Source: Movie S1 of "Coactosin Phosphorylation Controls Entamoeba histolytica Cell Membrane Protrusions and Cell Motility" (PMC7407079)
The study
The authors ask whether phosphorylation of EhCoactosin at serine 147 matters for the behaviour of E. histolytica trophozoites (the motile form). They overexpress HA-tagged versions of the protein from a tetracycline-inducible promoter in HM-1:IMSS trophozoites, which still carry their own normal coactosin gene.

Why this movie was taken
It compares the four lines side by side as live cells on glass. Each panel is a separate field. Top left: Empty vector (control). Top right: Coac-WT (wild-type protein). Bottom left: Coac-A (S147A, cannot be phosphorylated at this site). Bottom right: Coac-D (S147D, mimics phosphorylation). Expression was induced with tetracycline for 24 h, and cells settled for 10 min on glass-bottom dishes in complete TYI medium. Imaging is transmitted light with a 20x objective; there is no fluorescent marker. Frames are 0.4 s apart for 3 min; playback is 15 frames per second. Scale bars 100 µm (printed as "uM"). No clock is printed.

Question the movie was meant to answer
How do cell shape, activity at the cell edge and movement compare among the four lines?

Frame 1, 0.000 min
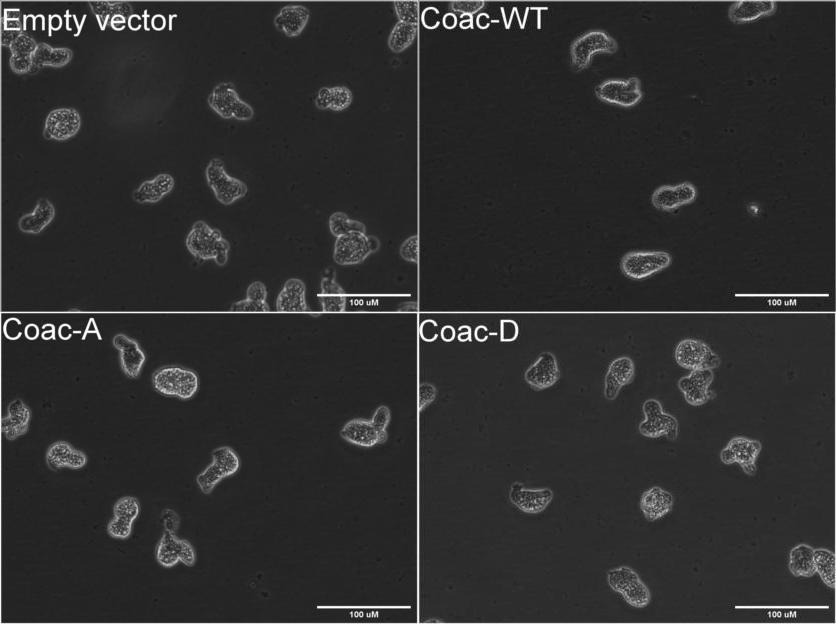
Entamoeba trophozoites crawl by squeezing their own cytoplasm. A contractile actin-myosin cortex pressurises the cell, and where the cortex tears or lets go of the membrane, fluid pushes out a rounded bleb. Granular endoplasm then streams in, while new actin assembles under the bare membrane and turns the bulge into either a leading pseudopod or a retracting lobe. Motility therefore needs a cortex strong enough to hold pressure, yet quick enough to break and rebuild. Coactosin binds actin filaments, and in other work it tends to protect them from disassembly. The experiment asks whether serine 147 phosphorylation tunes this balance, with each extra protein acting on top of the cell's native coactosin.

The cells are attached and already polarised or lobed in all four lines, so all can break symmetry. Control cells carry rounded lobes, some nearly free of granules, as expected of young protrusions. Several Coac-D cells bear two or three lobes, and some Coac-A cells extend one, including a clear-tipped lobe on a narrow neck. The few Coac-WT cells look smoother and more compact, perhaps reflecting a stiffer cortex, but one instant and so few cells cannot show that. Speed and protrusion turnover remain unknown.

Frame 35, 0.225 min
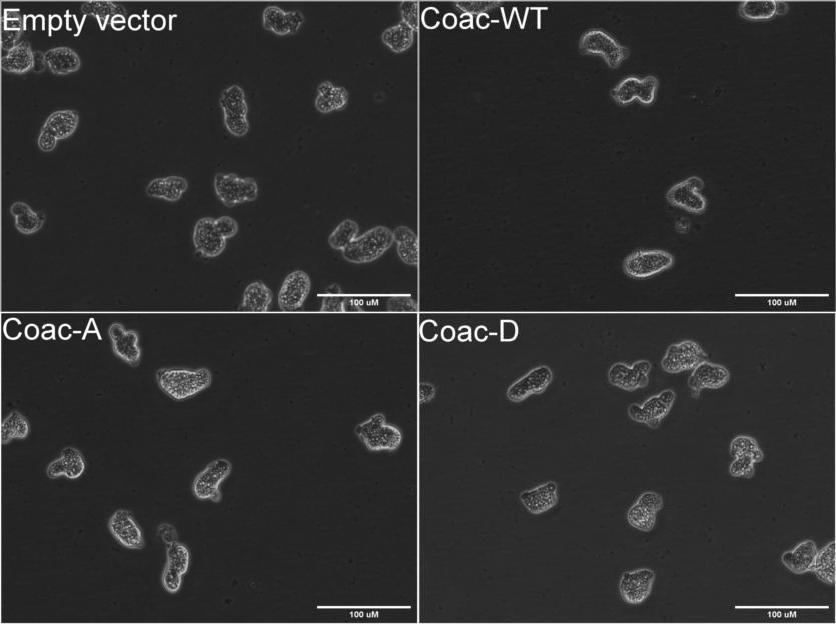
The trophozoites steer by making lobes compete for the same pressurised cytoplasm, and a lobe can win within seconds. One Coac-A cell shows this clearly. It pushes out a second lobe beside an existing one, granular endoplasm pours into the newcomer, the older lobe shrinks, and the body follows. Probably the cortex gave way at the new site, relieving pressure, while myosin squeezed the losing side. Another Coac-A cell streams away from its clear-tipped lobe, leaving it pale and trailing. That lobe was therefore not a leading pseudopod here, as my earlier wording might suggest; it looks more like a spent protrusion or tail remnant.

Control cells also turn lobes into flow: one rounded cell sprouts a lobe that fills with granules, and another pours into a side bulge and elongates. Coac-D cells repeatedly lose and regrow lobes. Two Coac-WT cells bend and fork, so their cortex is not uniformly rigid, but the lowest one barely changes shape or position. Thirteen seconds cannot yet rank the lines.

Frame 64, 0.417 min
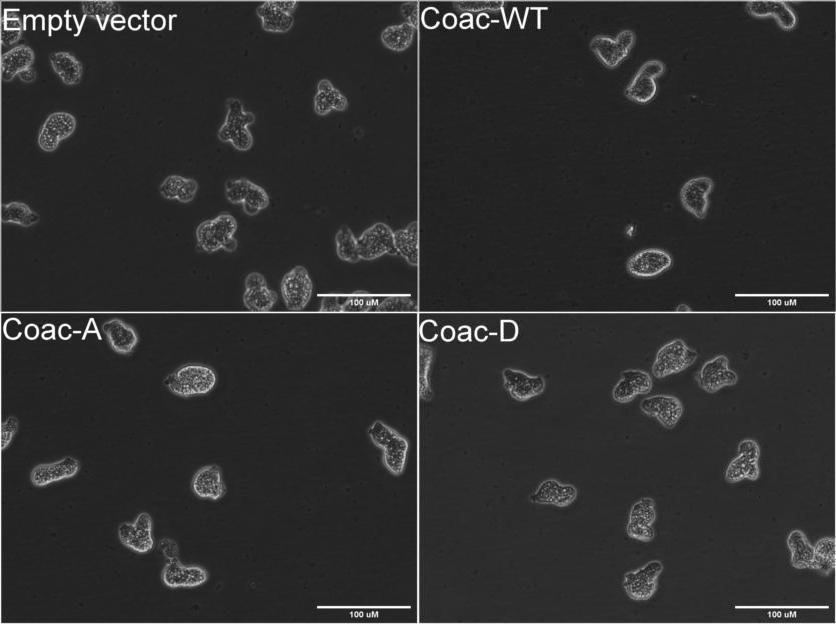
Blebs are now becoming leading edges, and one Coac-A cell shows the whole sequence. A small, round, nearly granule-free bleb pops out on a narrow neck, swells over about two seconds, then fills with granular endoplasm, and by eight seconds the cell has bent around into it. The narrow base suggests that the membrane detached over a small patch before the opening widened. New actin probably then stabilised the bulge, though it is not visible here.

Not every lobe commits: another Coac-A cell extends one way, then sprouts a competing lobe and becomes heart-shaped, while the central one draws in both ends and rounds up. S147A therefore permits both protrusion and retraction. Coac-D cells also keep reshaping, and one travels roughly 15 µm with a pointed rear, while a control cell branches into several lobes at once. Most Coac-WT cells bend or extend, yet the lowest again stays oval and in place, so wild-type overexpression has no uniform effect so far.

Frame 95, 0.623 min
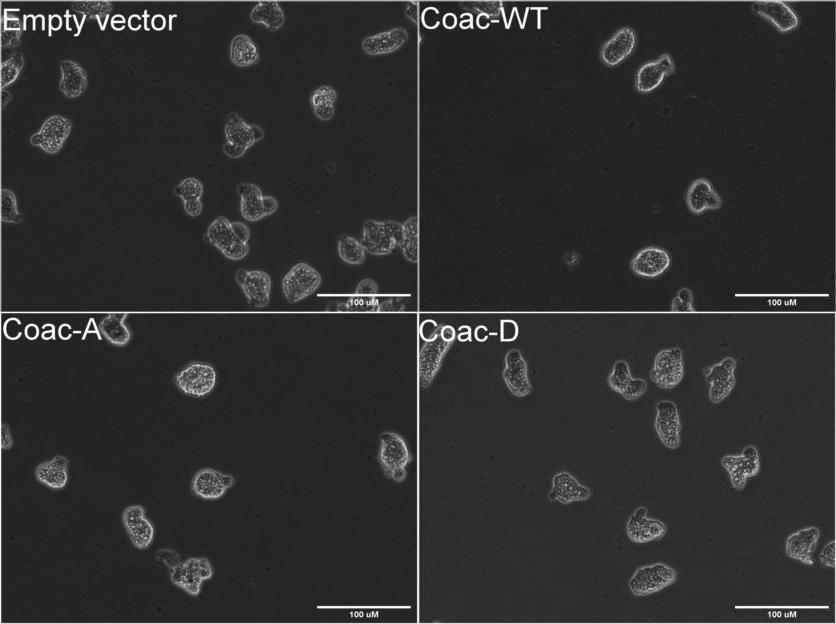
The trophozoites are resetting their polarity: many retract old lobes, become briefly compact, then bleb at a new site. Two Coac-WT cells smooth out within a few seconds, then push out new lobes, one through a narrow neck and the other from its previously concave side. Coac-A cells do the same: the central one stays round, then pops out a side bleb, and the bent cell at the edge rounds before sprouting a narrow lobe. Retraction probably restores a continuous, pressurised cortex until it fails at another weak spot. The heart-shaped Coac-A cell settles on a single axis.

Several Coac-D cells instead keep redirecting flow while lobed. The isolated one extends a lobe, draws it in, and points elsewhere within about ten seconds, gaining little ground, so protrusion does not guarantee migration. Control cells bleb in several places; one rounded cell travels tens of micrometres within seconds, probably by drifting loosely rather than crawling. The lowest Coac-WT cell remains oval and stationary.

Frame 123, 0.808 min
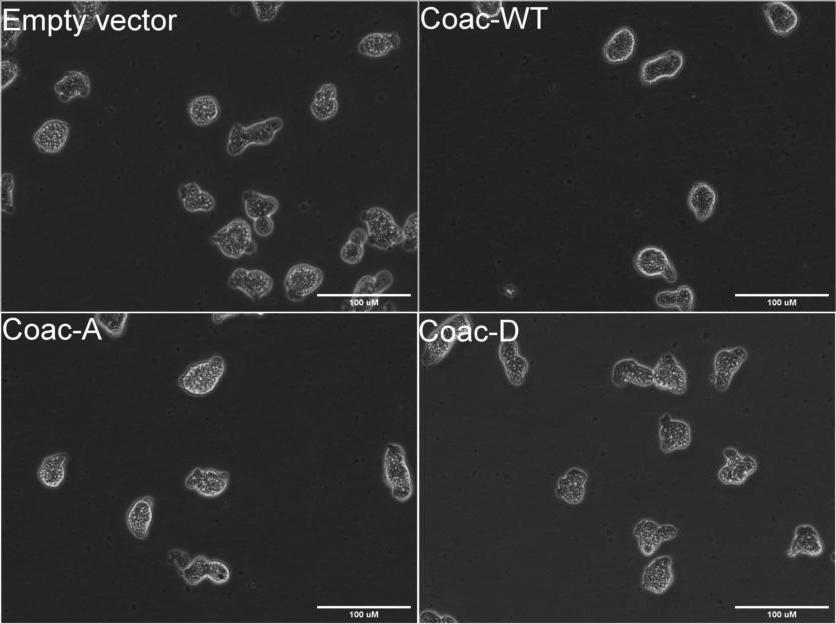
The quietest Coac-WT cell finally breaks symmetry: from about 0.69 min a small bulge on its lower side lengthens over some seven seconds into a narrow lobe while the body stays round. Its cortex was therefore not locked; it probably held pressure for longer before one patch failed. The lobe points toward a second Coac-WT cell that is crawling in from the field edge, blebbing as it comes, but the two do not yet touch. In the upper pair, one Coac-WT cell fills its narrow-necked lobe and becomes an elongated, waisted cell, so overexpressed wild-type protein still allows a bleb to become a new cell axis.

Control cells show both commitment and switching. One feeds a single lobe for about ten seconds, losing its branched shape, while another absorbs its side lobe, then buds a round bleb from a different face. The rounded control cell glides some 75 µm without protruding, which supports drift.

In Coac-A, the lowest cell pours away from its pale remnant, and the central one swaps its side bleb for an extension opposite. Coac-D cells keep exchanging lobes, and one extends until it touches its neighbour. No clear ranking has emerged.

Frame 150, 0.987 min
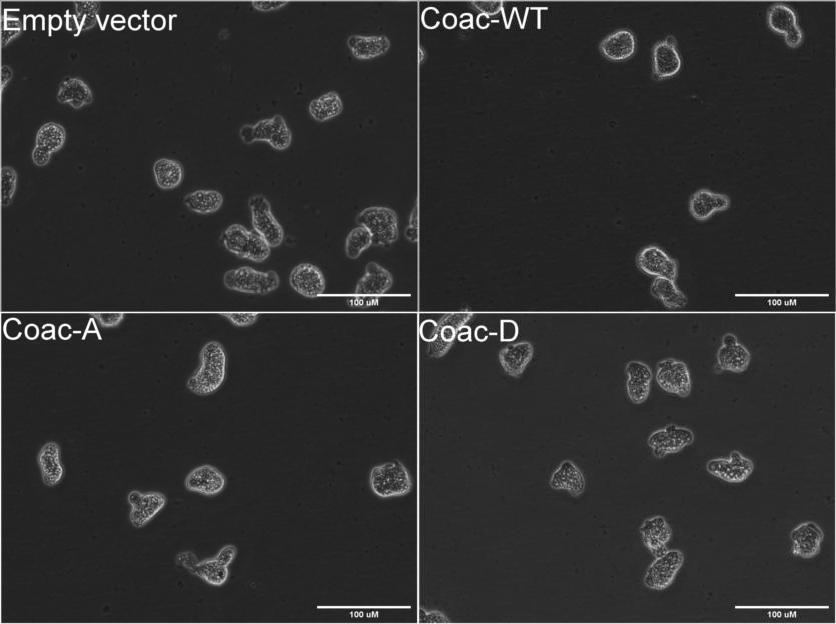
Neck widening is what turns a local bleb into a whole-cell axis. In a Coac-WT cell that was nearly round, a small side bleb appears within about four seconds, grows on a narrow neck, then receives granules as its base broadens. Opening the base probably lowers resistance to endoplasmic flow. Another Coac-WT cell near the field edge buds in the same way, and the formerly elongated one compacts before blebbing from a new face. Wild-type overexpression thus slows neither initiation nor filling in any obvious way here. The once-quiet Coac-WT cell broadens its narrow lobe, and at about 0.88 min the lobe meets a bleb from the cell arriving below it. The two then stay pressed together, so this is contact between separate cells.

A necked control cell likewise pours into its lower lobe and becomes one elongated cell. The rounded control cell drifts another 80 µm or so.

In Coac-A, one cell extends and then buds from its flank, while the lowest turns its front yet keeps the pale remnant attached. Several Coac-D cells absorb lobes into smoother bodies, then bleb again; one withdraws from its touching neighbour, so that contact was brief.

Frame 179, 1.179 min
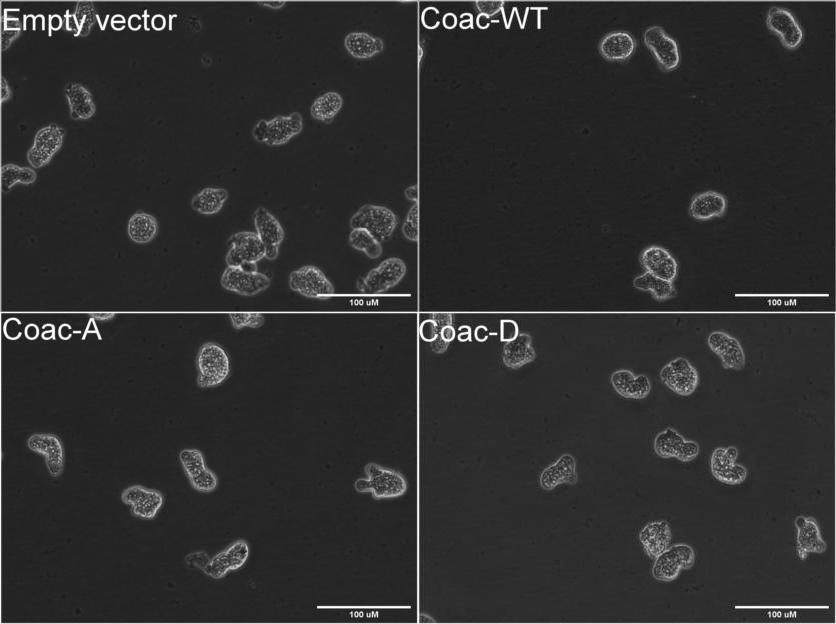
A bleb can take over a trophozoite's polarity in about six seconds. The central Coac-A cell, oval and nearly lobe-free, pops out a small clear bleb within two seconds. It swells on a neck, fills with granules, and the neck broadens until the cell is one elongated body. A second Coac-A cell blebs at one end and bends into it. Unphosphorylatable coactosin thus allows rapid cortical failure and commitment, although native coactosin may contribute. The lowest Coac-A cell merges its lobes into one axis but still drags its pale remnant.

Coac-WT cells resolve blebs both ways: two necked cells become smooth and elongated, while the one whose side lobe had begun filling reabsorbs it and becomes oval almost in place. Granule entry therefore does not guarantee a new axis, as I implied earlier. Coac-D cells likewise vary, one straightening and another curling between competing lobes.

A clustered control cell blebs into the gap beside a neighbour and presses against it; the rounded one drifts another 65 µm or so.

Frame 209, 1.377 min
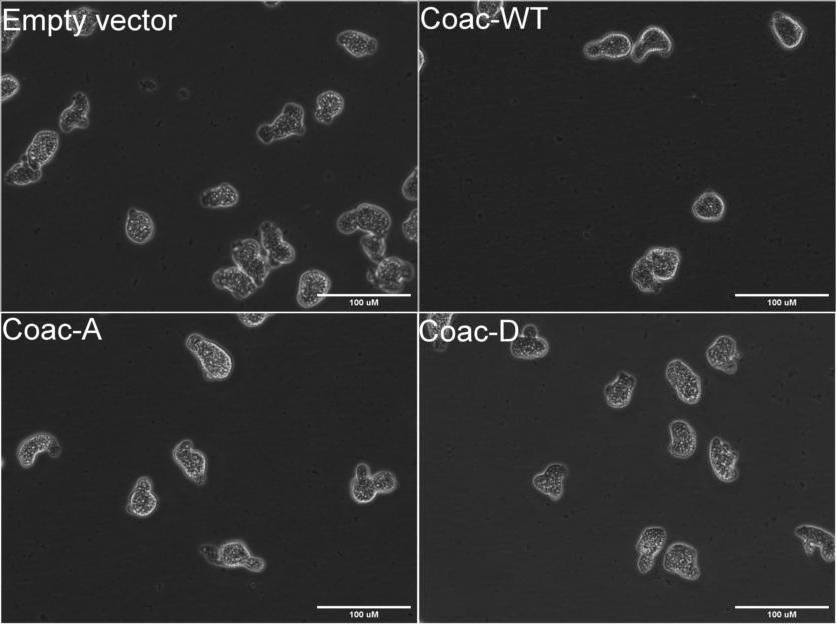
A trophozoite can move much of its endoplasm through a neck that stays narrow, so neck widening is not essential, as I suggested earlier. In the right-hand Coac-A cell, a side bleb fills within about four seconds to make a dumbbell. The newer half then enlarges and sprouts its own lobe while the older half shrinks but persists. Probably a persistent actin-myosin ring holds the waist, though a folded membrane could look similar.

The top Coac-A cell reverses its axis more smoothly, extending opposite its small lower lobe over about ten seconds. Another rounds up before budding.

One oval Coac-WT cell pushes out a lobe and becomes waisted, its neighbour arches, and an isolated one rounds almost in place. Several Coac-D cells consolidate into smoother bodies, while one buds a round bleb and the touching pair separates.

The formerly drifting control cell now stays put and forms a small bleb, perhaps having regained adhesion.

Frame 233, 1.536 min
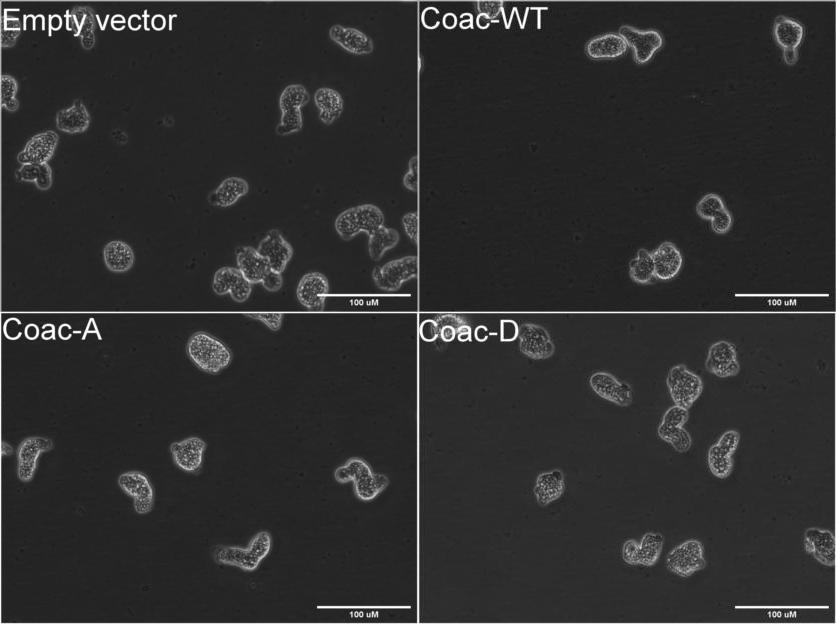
Granular endoplasm keeps draining into one lobe at the expense of another, probably whichever offers least resistance. In the dumbbell-shaped Coac-A cell, the upper lobe lengthens and fills while the other half becomes pale and small, and a new bleb then emerges beyond the filled lobe. The earlier waist thus probably slowed transfer without stopping it. The lowest Coac-A cell sends granules back into its pale remnant over about four seconds while its front turns, so the remnant is still open to the cell's cytoplasm and is not a dead fragment. The top Coac-A cell draws its tapered lobe into a smooth oval within about five seconds and then holds that shape.

Two compact Coac-WT cells bleb afresh. The isolated one pushes out a narrow lobe that fills until the cell is bent and waisted, and the oval one sprouts a slimmer lobe later. Rounding here was therefore a pause in polarity, not a loss of protrusive ability.

One Coac-D cell absorbs its round bleb, another streamlines, and a third extends into contact with its neighbour.

The rounded control cell, after roughly 18 s in one place, loses its bleb and drifts another 40 µm or so, so any attachment was brief.

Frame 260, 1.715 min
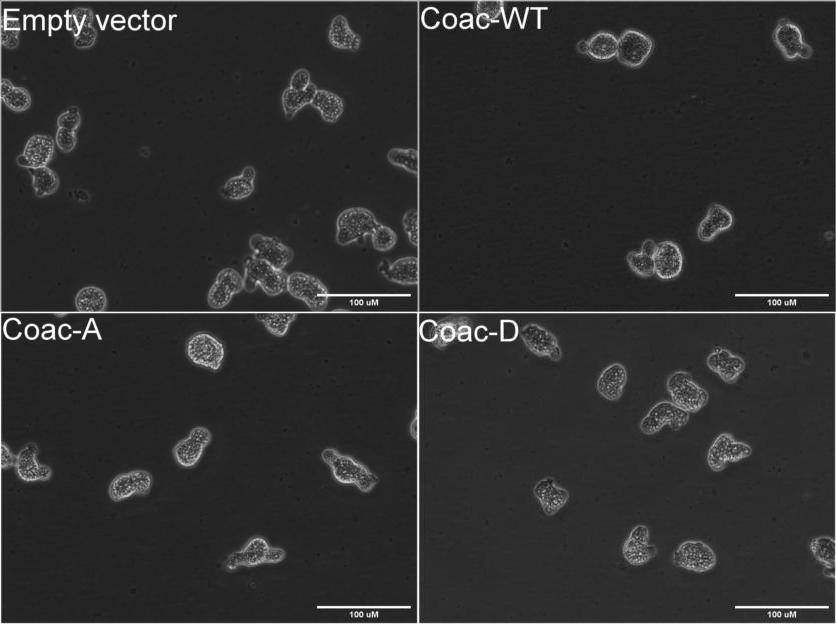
The trophozoites keep repolarising, and a fresh bleb can replace the front in three to four seconds. The central Coac-A cell first holds a blunt, compact shape, then pops out a small bleb that fills with granules until the body elongates behind it. Its neighbour turns without an obvious neck: endoplasm flows into a broad new lobe while the old one is absorbed. The dumbbell-shaped Coac-A cell straightens into one axis, so its waist was temporary, more like a transient cortical band or fold than a fixed ring. The lowest draws its refilled remnant in to a short, crumpled tail, as a contracting rear would, and blebs from the other end.

Coac-WT cells also switch direction. The three-cornered one draws its lobes into a smooth, rounded body, and the necked one near the field edge broadens its lobe into a tapered end, then blebs from its side. Among control cells, one bends against a neighbour and buds into a necked lobe; the rounded one drifts another 55 µm or so.

Coac-D cells bend and branch mostly through broad lobes, the lower of the touching pair arching sideways. Broader openings could mean wider cortical release, but too few events support a line difference.

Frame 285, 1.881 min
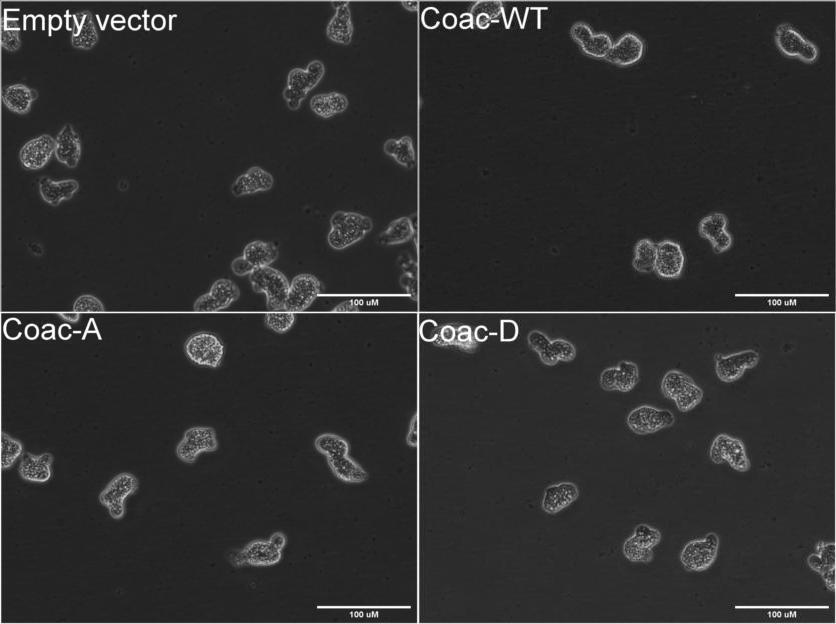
Two Coac-A cells in one field now sit at opposite ends of the cortical cycle. The right-hand one pops out a clear bleb within three seconds, fills it in about three more, and becomes a long, waisted body. The top one stays round and in place throughout, as it has since smoothing out, so its cortex probably holds without a patch failing. S147A therefore does not impose one rate of blebbing. The lowest cell absorbs a lobe and buds a clear bleb beside it, still trailing its pale remnant.

Coac-WT shows the same spread: two cells fill terminal blebs into waisted bodies, while a round one barely changes beside a neighbour that reabsorbs its lobe.

A small rounded control cell that had been pressed against a much larger neighbour pulls free and elongates away. The two were already separate cells in contact more than half a minute earlier, so this is an adhesion letting go rather than a piece pinching off. The bent control cell also parts from the neighbour it had pressed against.

Coac-D cells part, smooth and extend again, so turnover continues there too.

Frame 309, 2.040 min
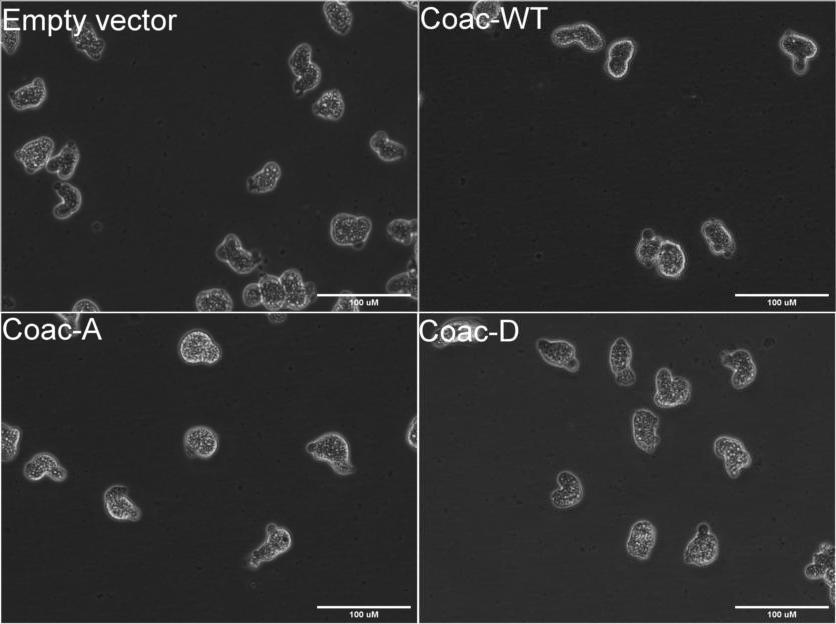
A quiet cortex proves to be only a pause. The top Coac-A trophozoite, round for about twenty seconds, pushes out a broad, granule-filled lobe on one side, then within about two seconds bulges on the opposite side instead. Its cortex had probably stayed pressurised, and losing resistance at a second site redirected the endoplasm before the first lobe could commit. The central Coac-A cell goes the other way, drawing in its bent arms until it is round. A third empties into its terminal lobe in about three seconds, leaving a pale former body, then sprouts a new tip ahead. The lowest fills its lobe, merges it back into one body and buds a small bleb, while its remnant stays attached as a short tail behind.

The rounded cell of the upper Coac-WT pair likewise breaks its pause, blebbing, elongating and parting from its neighbour; another smooths its terminal bleb before budding from its flank. Control cells fill lobes and bend, while Coac-D cells consolidate and one buds a clear, necked bleb. Pauses therefore occur in both Coac-A and Coac-WT, and still do not separate the lines.

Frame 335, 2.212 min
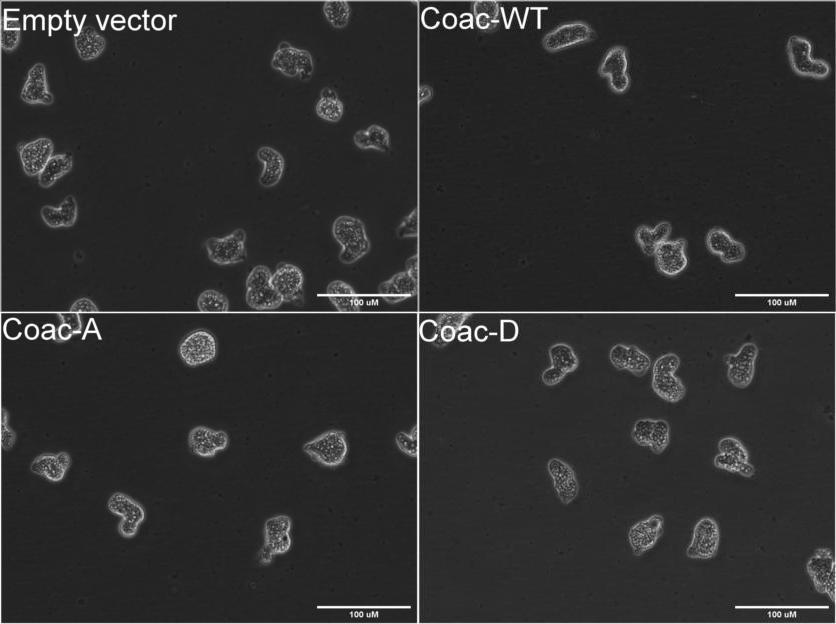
A cortical breach does not guarantee a new front: the top Coac-A trophozoite takes back its bulge over about five seconds and returns to a round shape in place. Its cortex probably resealed before flow could fix an axis, so the break I reported last time was abortive. The central Coac-A cell stays round for about seven seconds, then pushes out a lobe that is already granular two seconds later. The right-hand one absorbs its lobe and becomes a teardrop with one pointed end, while the lowest still drags a pale remnant.

Filling also varies between cells. The Coac-D cell's clear, necked bleb opens broadly within about four seconds and merges into a smooth oval, whereas a control cell's bleb stays necked and largely granule-free for about five seconds, perhaps because its base resists flow.

Two Coac-WT cells feed lobes into bent or waisted bodies, and another forks beside its rounder partner. Another Coac-D cell swings its long axis by roughly a right angle. Outcomes still differ as much within lines as between them.

